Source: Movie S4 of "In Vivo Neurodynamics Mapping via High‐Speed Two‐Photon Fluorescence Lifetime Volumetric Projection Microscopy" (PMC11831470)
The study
The authors build a two-photon microscope that uses an axially elongated Bessel beam and frequency-domain lifetime detection to record fluorescence intensity and lifetime projected from a volume, with a neural network to reduce noise. They test it on cultured cells, zebrafish and mice.

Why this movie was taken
To test the method on astrocytes in an anaesthetised C57 mouse, through a cranial window, at 200-230 µm depth. Astrocytes are labelled with the injected red dye sulforhodamine 101 (SR101); no calcium indicator is described for this recording. Left panels: intensity (cyan display). Right panels: lifetime, colour scale 0 (blue) to 4 ns (red). Top row: raw input; bottom row: network output of the same recording. Purple arrowheads mark a site the authors examine as astrocyte gap junctions. Laser excitation continues throughout. One image every 5 s (0.2 frames per second) for about 250 s; printed clock 00:00 to 04:05 (min:s). Scale bar 25 µm.

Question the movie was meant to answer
Do SR101 intensity and lifetime at the marked site change or stay steady over the recording, and how do raw and network-processed images compare?

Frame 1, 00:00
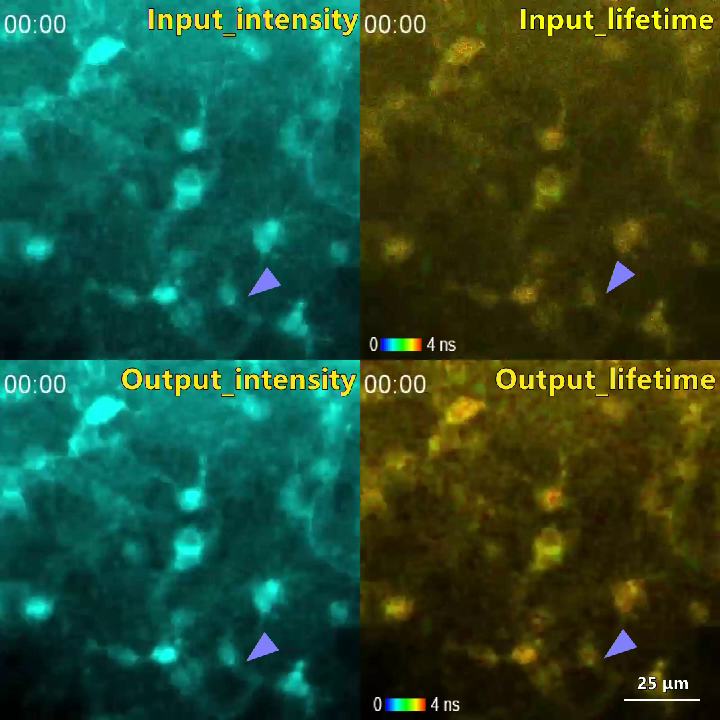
Glial cells in the upper cortex of an anaesthetised mouse are filled with SR101, and their bodies stand out against a hazier background, probably fine astrocytic processes mixed with out-of-focus and residual dye. In other work, astrocytes take up SR101 through the organic anion transporter OATP1C1, and it spreads through gap junctions, the channels that also let the astrocyte network share ions and metabolites. It passes into oligodendrocytes too, and over 30% of SR101-labelled cortical cells were oligodendrocytes in one study (PMC5328990), so not every labelled soma here need be an astrocyte. Dark, dye-free patches between the cells are probably unstained neuronal somata. One rounded cell has a dim centre and a bright band, which could be a less-stained nucleus or an endfoot around a small vessel; the axial projection merges depths and cannot decide.

Intensity reports mainly how much dye is present, lifetime mostly its molecular surroundings. Most somata read about 3.2 ns, the rounded cell slightly less, and a small fleck below the leftmost astrocyte clearly less, about 2.9 ns.

The arrowhead marks faint signal beside a weakly stained cell. Individual junctions are far too small to resolve, so this is a candidate contact site. One frame sets a baseline; coming frames test whether dye content or environment there drifts under continued excitation. SR101 does not report calcium.

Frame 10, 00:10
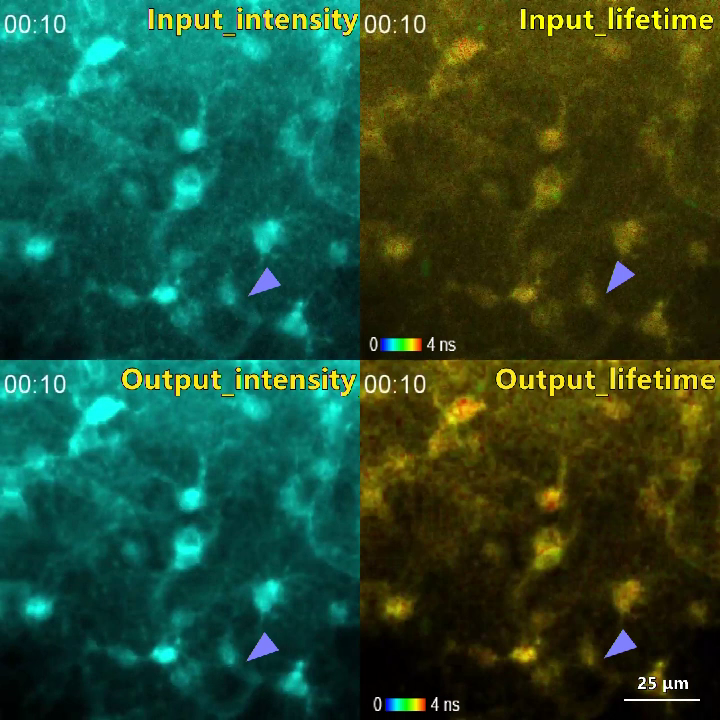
The astrocytes hold their dye steadily over these ten seconds: the same somata and processes keep their positions, shapes and relative SR101 brightness, with no obvious bleaching or leakage. This fits dye that has already spread through the cells and probably the coupled network. A steady level cannot show whether the junctions are open, because exchange between equally loaded cells causes no net change.

At the marked site the faint signal persists, with no consistent shift in intensity or lifetime. The processed lifetime image brightens across the whole field at 00:05 and dims again by 00:10, without a matching change in the raw data, so it is more likely a processing effect than a tissue-wide response. The shorter-lifetime patch on the rounded cell's lower rim stays near 3.0 ns in the raw data throughout, so it probably marks a stable local difference, in dye environment or from other fluorescence mixed in. A process leading away below this cell is now clearer, but it was already faintly present, so it has not grown.

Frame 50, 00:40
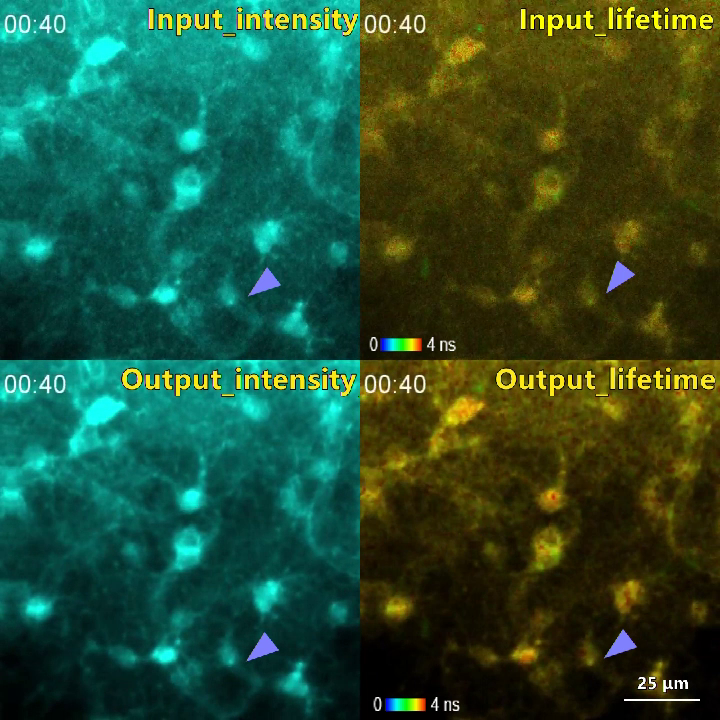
The SR101-loaded astrocytes keep their shape and brightness over these 30 seconds, but short-lived signals appear at the marked site. At 00:15 three compact bright spots with clearly shorter lifetime than the somata appear: one on the weakly stained cell, a larger one about 7 µm across between it and the astrocyte beyond, and a third farther below. They lie around the edge of a dark, dye-free area about 12-15 µm across, probably an unstained neuron, and are gone by 00:20. The raw and processed data both show them, so the network did not invent them. At 00:25 a thin, short-lifetime streak crosses just below the bright neighbouring astrocyte. It is gone from the raw data by 00:30 but lingers in the processed lifetime, so the network can carry a brief signal into the next image.

Such abrupt, local changes are hard to explain by dye crossing gap junctions, which should shift signal between connected cells without necessarily shortening lifetime. Cells or particles passing through a capillary that bends round the neuron are one guess; brief local changes in dye environment remain possible. By 00:40 the site is back near baseline, so this is a transient, not a lasting change in coupling or dye content.

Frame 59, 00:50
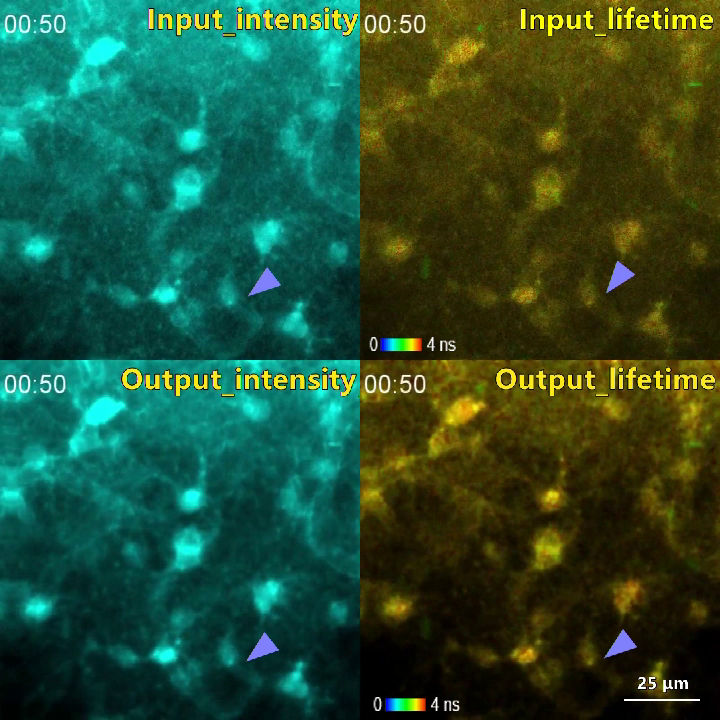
The astrocytes hold their SR101 over these ten seconds. Somata and processes keep their positions and brightness, and the cell at the marked site stays faint with no lasting shift in intensity or lifetime. There is still no sign of net dye loss or redistribution under continued excitation, though this cannot show whether the gap junctions are open.

The rounded cell keeps its dim centre above a bright band, and its lower rim stays near 3.0 ns, slightly shorter than the other somata. This steadiness suggests a fixed arrangement, a nucleus or an enclosed lumen, rather than dye moving inward.

Another brief event appears at 00:50, far from the marked site: a thin, short-lifetime dash below an astrocyte near the long curved process. It is present in raw and processed data and was absent at 00:45. Lying along one narrow line, it would fit a fluorescent particle or blood cell crossing the beam, but no vessel is confirmed and a detection glitch is possible. Such transients are therefore not specific to the candidate junction.

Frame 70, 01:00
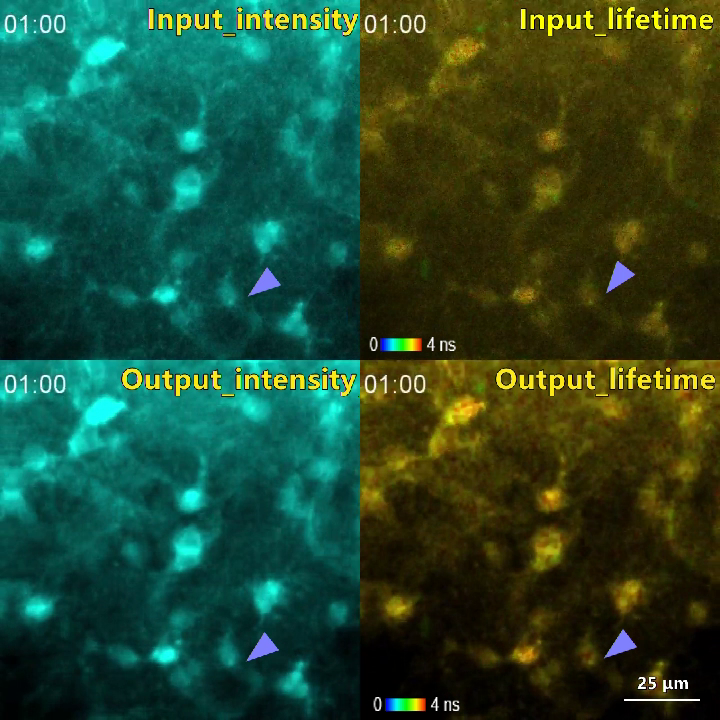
The astrocytes keep their SR101 for another ten seconds: somata and processes stay in place, and the weakly stained cell at the marked site shows no lasting change in lifetime. Its slightly longer-lifetime speckle at 01:00 is within the usual mottling.

The dash near the long curved process is gone by 00:55, without trace in the neighbouring astrocyte, but another appears at 00:55 beside a soma farther up the same row of cells and clears by 01:00. A small short-lifetime fleck below the leftmost astrocyte behaves differently: it has been there since the first image and has not moved. It may be an autofluorescent deposit, so not every short-lifetime signal need be a passing object.

At 00:55 the whole raw field dims by about 15%, somata and haze alike, and stays low at 01:00. Dye leaking from astrocytes would darken the cells and brighten the space between them, so a common cause such as excitation, blood absorption above, or image scaling is likelier. The processed intensity dips almost as much at 00:55 but recovers by 01:00.

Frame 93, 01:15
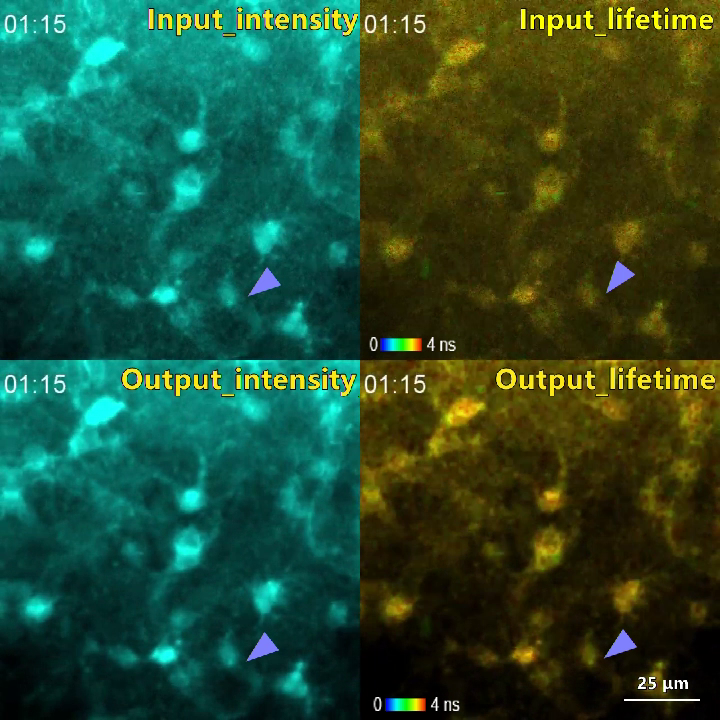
The astrocytes still retain their SR101 and their arrangement. The process below the rounded cell, that cell's bright band and the long curved process keep the same outlines and contrast from 01:00 to 01:15, and the somata have moved less than about 0.3 µm since the start, so there is no sign of swelling or remodelling. The raw field regains most of its earlier brightness by 01:05, so its dip was not lasting bleaching.

Brief short-lifetime dashes continue: near the far end of the curved process at 01:05, across that process at 01:10, and beside the rounded cell at 01:15, on a faint neighbouring soma. With those at 00:50 and 00:55, most now lie along the curved process or the row of somata above it. That would suit cells or particles passing along a small vessel there, each caught by one or two scan lines, though no vessel is labelled and glitches remain possible. The fleck below the leftmost astrocyte persists, supporting a stationary source.

At the marked site, intensity stays steady; its slightly shorter processed lifetime is within earlier mottling.

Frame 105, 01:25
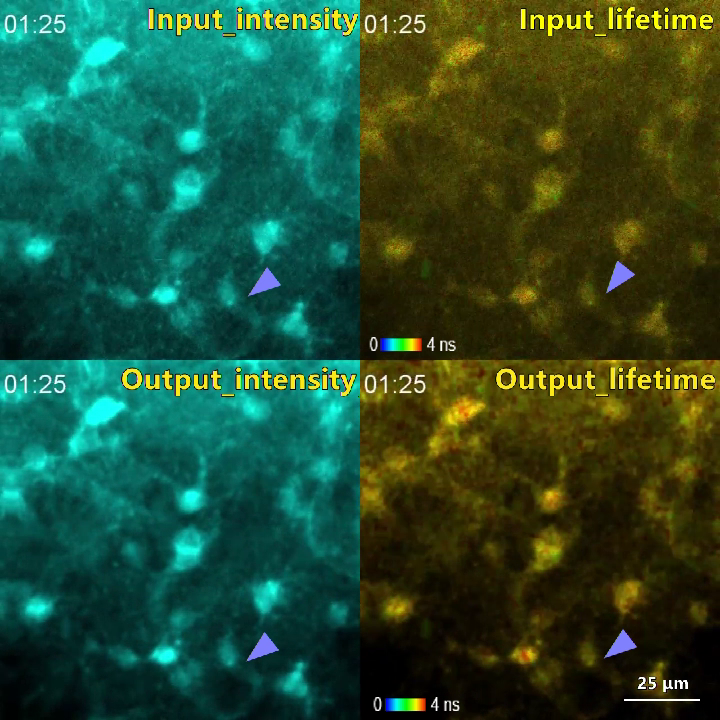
The astrocytes stay quiet over these ten seconds, holding their SR101 with no net loss or spread between cells. The curved process, the process below the rounded cell and the rounded cell's dim centre and bright band all keep their outlines, so neither remodelling nor dye movement is visible within or between cells.

The dash beside the rounded cell is gone by 01:20 and its faint neighbour looks unaltered, whereas the fleck below the leftmost astrocyte persists, again suggesting a fixed source.

In the processed lifetime, the uppermost astrocyte and the bright cell near the marked site show longer-lifetime cores by 01:25. The raw lifetime of these cores changes by only a few hundredths of a nanosecond and their intensity is steady, so a real shift in dye environment is unproven. The marked site itself shows no lasting change.

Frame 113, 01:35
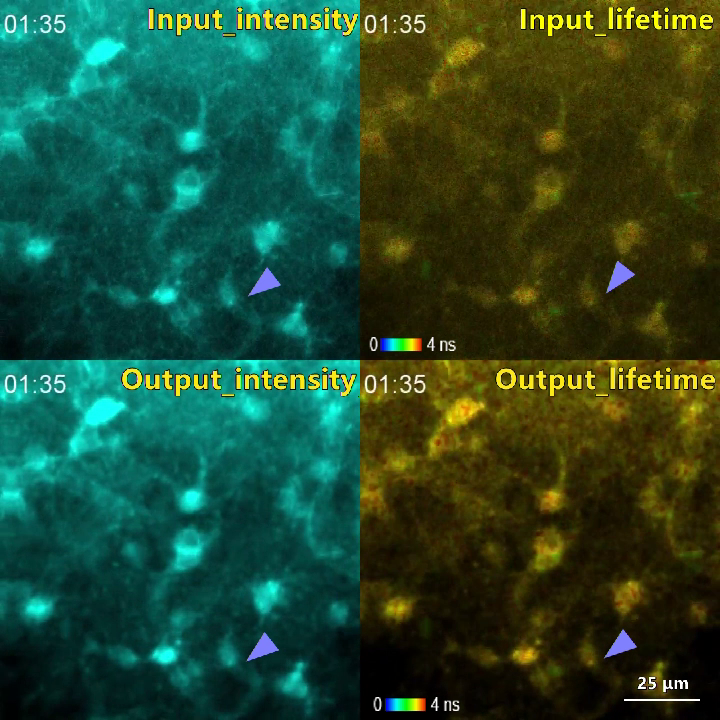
The astrocyte network keeps its SR101 load and layout, but the rounded cell shows a brief event. At 01:30 fine parallel stripes with clearly shorter lifetime cross its dim upper part and continue about 5 µm beyond its edge, beside the process that leaves that side, in raw and processed data. By 01:35 they are gone, and the dim centre and flat lower band are back. Dye entering through gap junctions should not appear as stripes and vanish within seconds. Something moving during the scan is likelier, possibly a cell or particle in a small vessel. The extended track lends some support to the dim centre being a lumen wrapped by an endfoot, though a vessel overlying at another depth, or a glitch, remains possible.

At 01:35 a short-lifetime dash returns near the end of the curved process, and a small patch appears below the bright cell near the marked site, within about 5 µm of the streak seen at 00:25.

The longer-lifetime cores seen at 01:25 have weakened, so they were probably noise. At the marked site, intensity holds and lifetime stays within its usual mottling.

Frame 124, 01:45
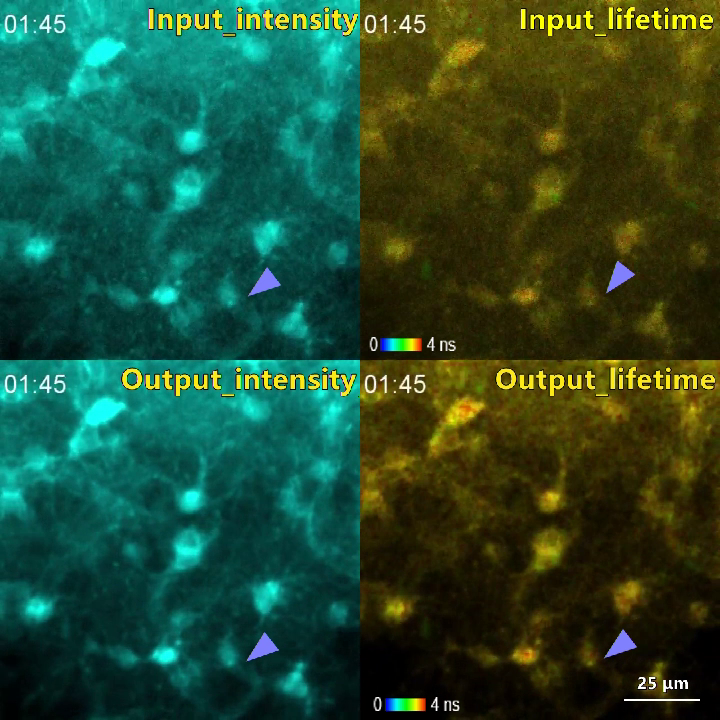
The astrocytes keep their SR101 with no visible net loss or transfer between cells, and the latest transients have cleared. The dash at the end of the curved process and the patch below the bright cell near the marked site are both gone by 01:40, leaving no change in the neighbouring cells' dye signal. The fleck below the leftmost astrocyte remains, so it still looks like a separate, fixed source.

The rounded cell keeps its dim centre above the bright band, so the 01:30 event has left no lasting change there. The raw field is slightly dimmer at 01:35 and 01:40, in somata and haze together, then recovers by 01:45 while the processed image holds steady; this is not a cellular change.

The uppermost astrocyte and the bright cell near the marked site again show longer-lifetime cores in the processed image at 01:45. Their return in the same cells makes purely random noise less certain than I suggested, but the raw change is small, so processing of bright somata could also produce it. The marked site shows no sustained change in intensity or lifetime.

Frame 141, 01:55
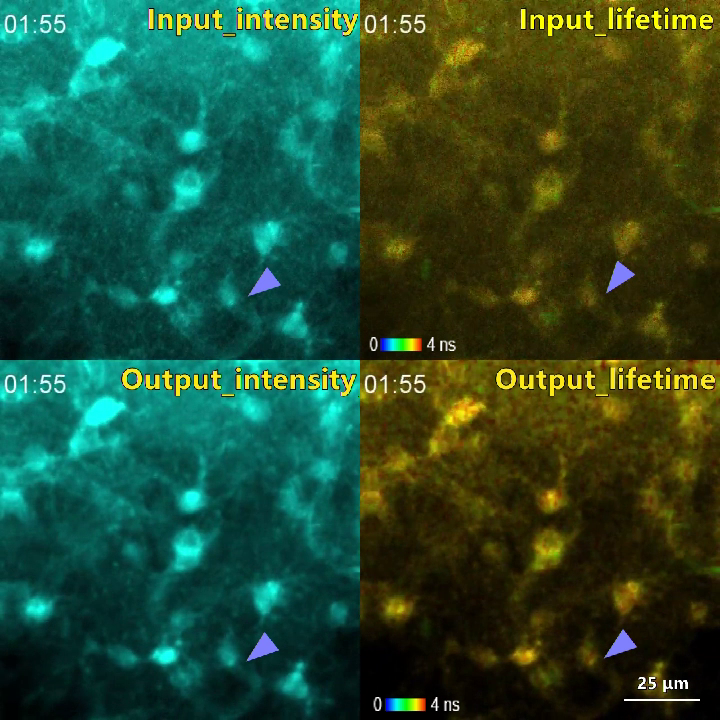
The astrocytes keep their SR101 and their arrangement, while brief short-lifetime signals return to places where they appeared before. At 01:50 a dash lies just below a soma in the row above the curved process. By 01:55 two thin dashes lie along the curved process, and a patch reappears below the bright cell near the marked site, where signals came and went at 00:25 and 01:35. The dashes on the curved process and the patch are visible in raw and processed data. This return to the same places makes random glitches less likely. Blood cells or particles repeatedly passing along small vessels would fit, and the curved process could be endfeet lining a capillary, but no vessel has been labelled.

The rounded cell again shows a dim centre above a bright lower band, unchanged since its event at 01:30.

The longer-lifetime core in the bright cell near the marked site fades by 01:50, while the small soma above the rounded cell gains one without brightening; noise or processing remains likelier than changing dye chemistry. The marked site holds steady.

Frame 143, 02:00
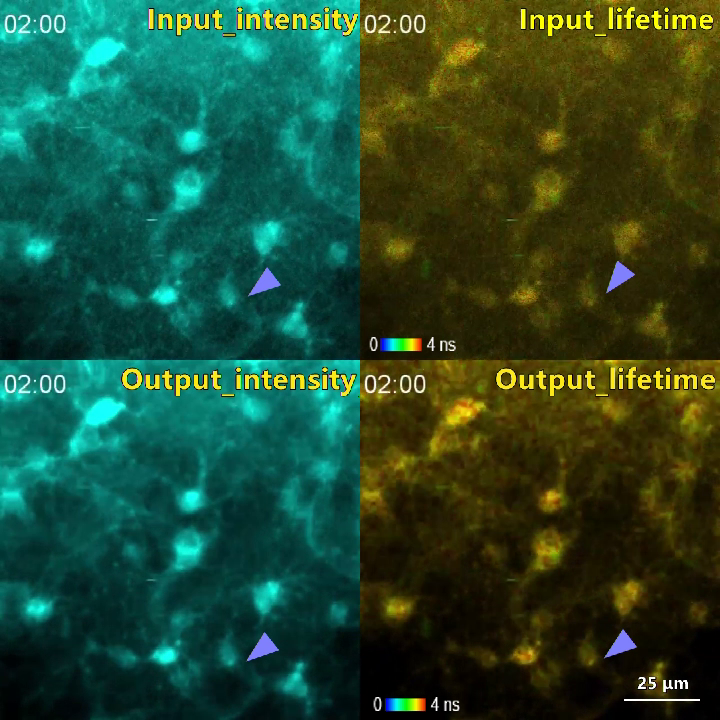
The astrocytes keep their SR101 load and layout, while the latest short-lived signals clear and others appear elsewhere. By 02:00 the dashes along the curved process and the patch below the bright cell near the marked site are gone, with no lasting change in either cell. Two new short-lifetime dashes lie beside the process leading away from the rounded cell, one at its upper part and a fainter one lower down, and another faint one appears in the haze near the leftmost upper cells.

All these dashes run parallel, even where nearby processes run at an angle, so their direction probably reflects the scan line that caught something briefly, not the course of a vessel. Their positions may be more telling: the two beside the process, with the dash on the faint soma at 01:15, fall along one gently curved line, as passing material in a capillary would. The network output keeps the first dash but nearly erases the fainter ones, so it can remove brief signals as well as noise. Glitches remain possible.

At the marked site, intensity holds; the processed lifetime looks slightly shorter, within earlier mottling.

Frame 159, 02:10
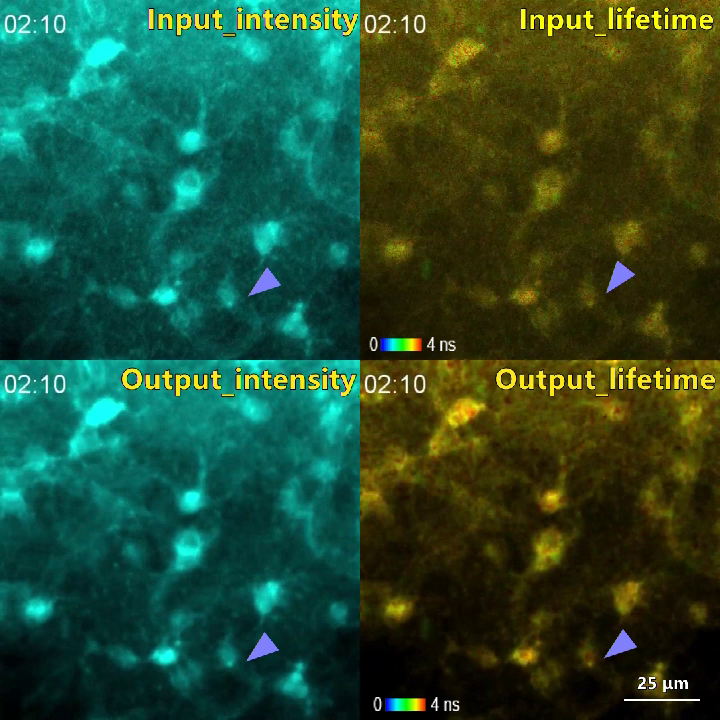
The astrocytes keep their SR101 load and layout, again with no net transfer between cells. The dashes from 02:00 are gone by 02:05, and the process beside the rounded cell looks unaltered. A fainter dash appears briefly at 02:05 near the small dim soma beside the rounded cell, where one lay at 01:15, and clears by 02:10. This second visit to the same spot again suits passing material in a fixed channel better than random glitches. The fleck below the leftmost astrocyte stays put, still behaving as a fixed source.

The rounded cell keeps its dim centre and flat lower band, with no sign of dye flow inside it.

The weakly stained cell at the marked site reads slightly longer in processed lifetime at 02:10, opposite to its shift at 02:00, while its intensity barely changes. A swing in both directions fits noise around a stable dye environment better than a developing response. The steady intensity gives no sign of net dye movement there, but equal exchange through open junctions would look the same.

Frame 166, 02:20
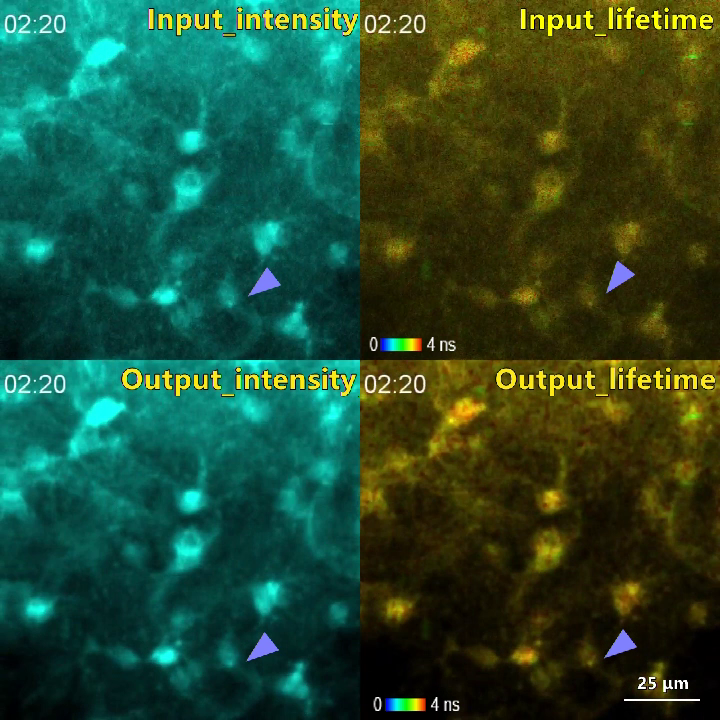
The astrocytes keep their SR101 through a brief dimming of the whole field. At 02:15 somata and haze fade together by about 20% in the raw images and nearly as much in the processed ones, then recover by 02:20. Cells could not lose and regain dye everywhere in seconds, and bleaching would not reverse, so changed excitation, blood absorption above or image scaling is likelier.

The rounded cell and the curved process keep their outlines through this dip, so the cells themselves have not remodelled.

Short-lifetime dashes continue: one lies in the haze about 25 µm to the side of the small soma above the rounded cell at 02:15, with a fainter one by the curved process. Both clear by 02:20, when others cross a soma near the curved process and the space just below the next soma in that row. Their source remains unknown, but this row and the curved process are repeatedly visited.

At the marked site, the longer processed lifetime seen at 02:10 has faded while intensity has returned to its earlier level, supporting noise rather than a lasting change in dye environment.

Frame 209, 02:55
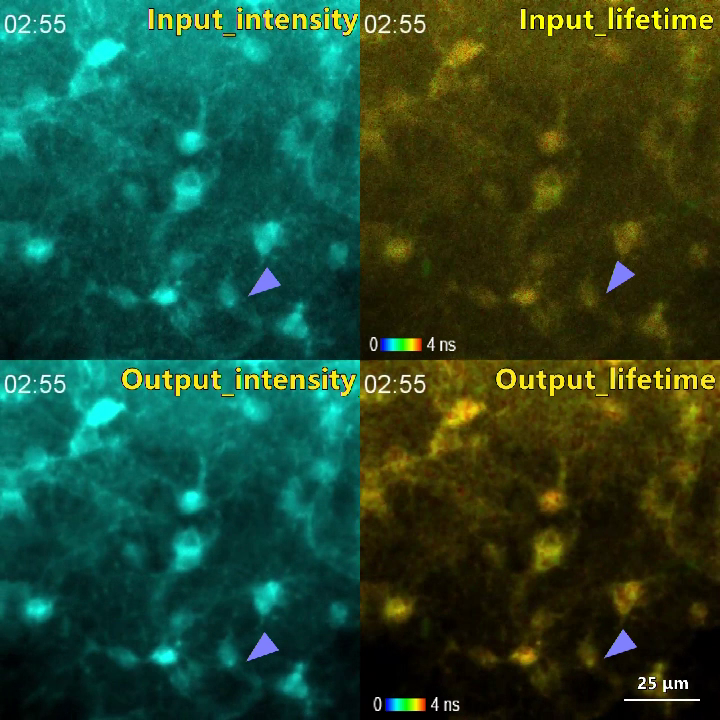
The astrocytes keep their SR101 load and layout over these 35 seconds, with no net loss or transfer between cells. The dashes at the curved process are gone by 02:25, but others then cluster along the process leading away from the rounded cell: beside its upper part at 02:30, near its lower end at 02:35, and near its upper part again at 02:45. With the dash there at 02:00, this repetition makes purely random glitches less likely. Blood cells or particles in a capillary beside that process would fit, and the process could then be an endfoot sheath, but no vessel is labelled. More dashes at 02:45 near the uppermost cells show that they are not confined there.

The rounded cell often reads shorter in lifetime than the small soma above it, including now in raw and processed data. This may reflect a different dye environment or mixing with other fluorescence.

At the marked site, intensity holds and the slightly shorter lifetime is within earlier fluctuations.

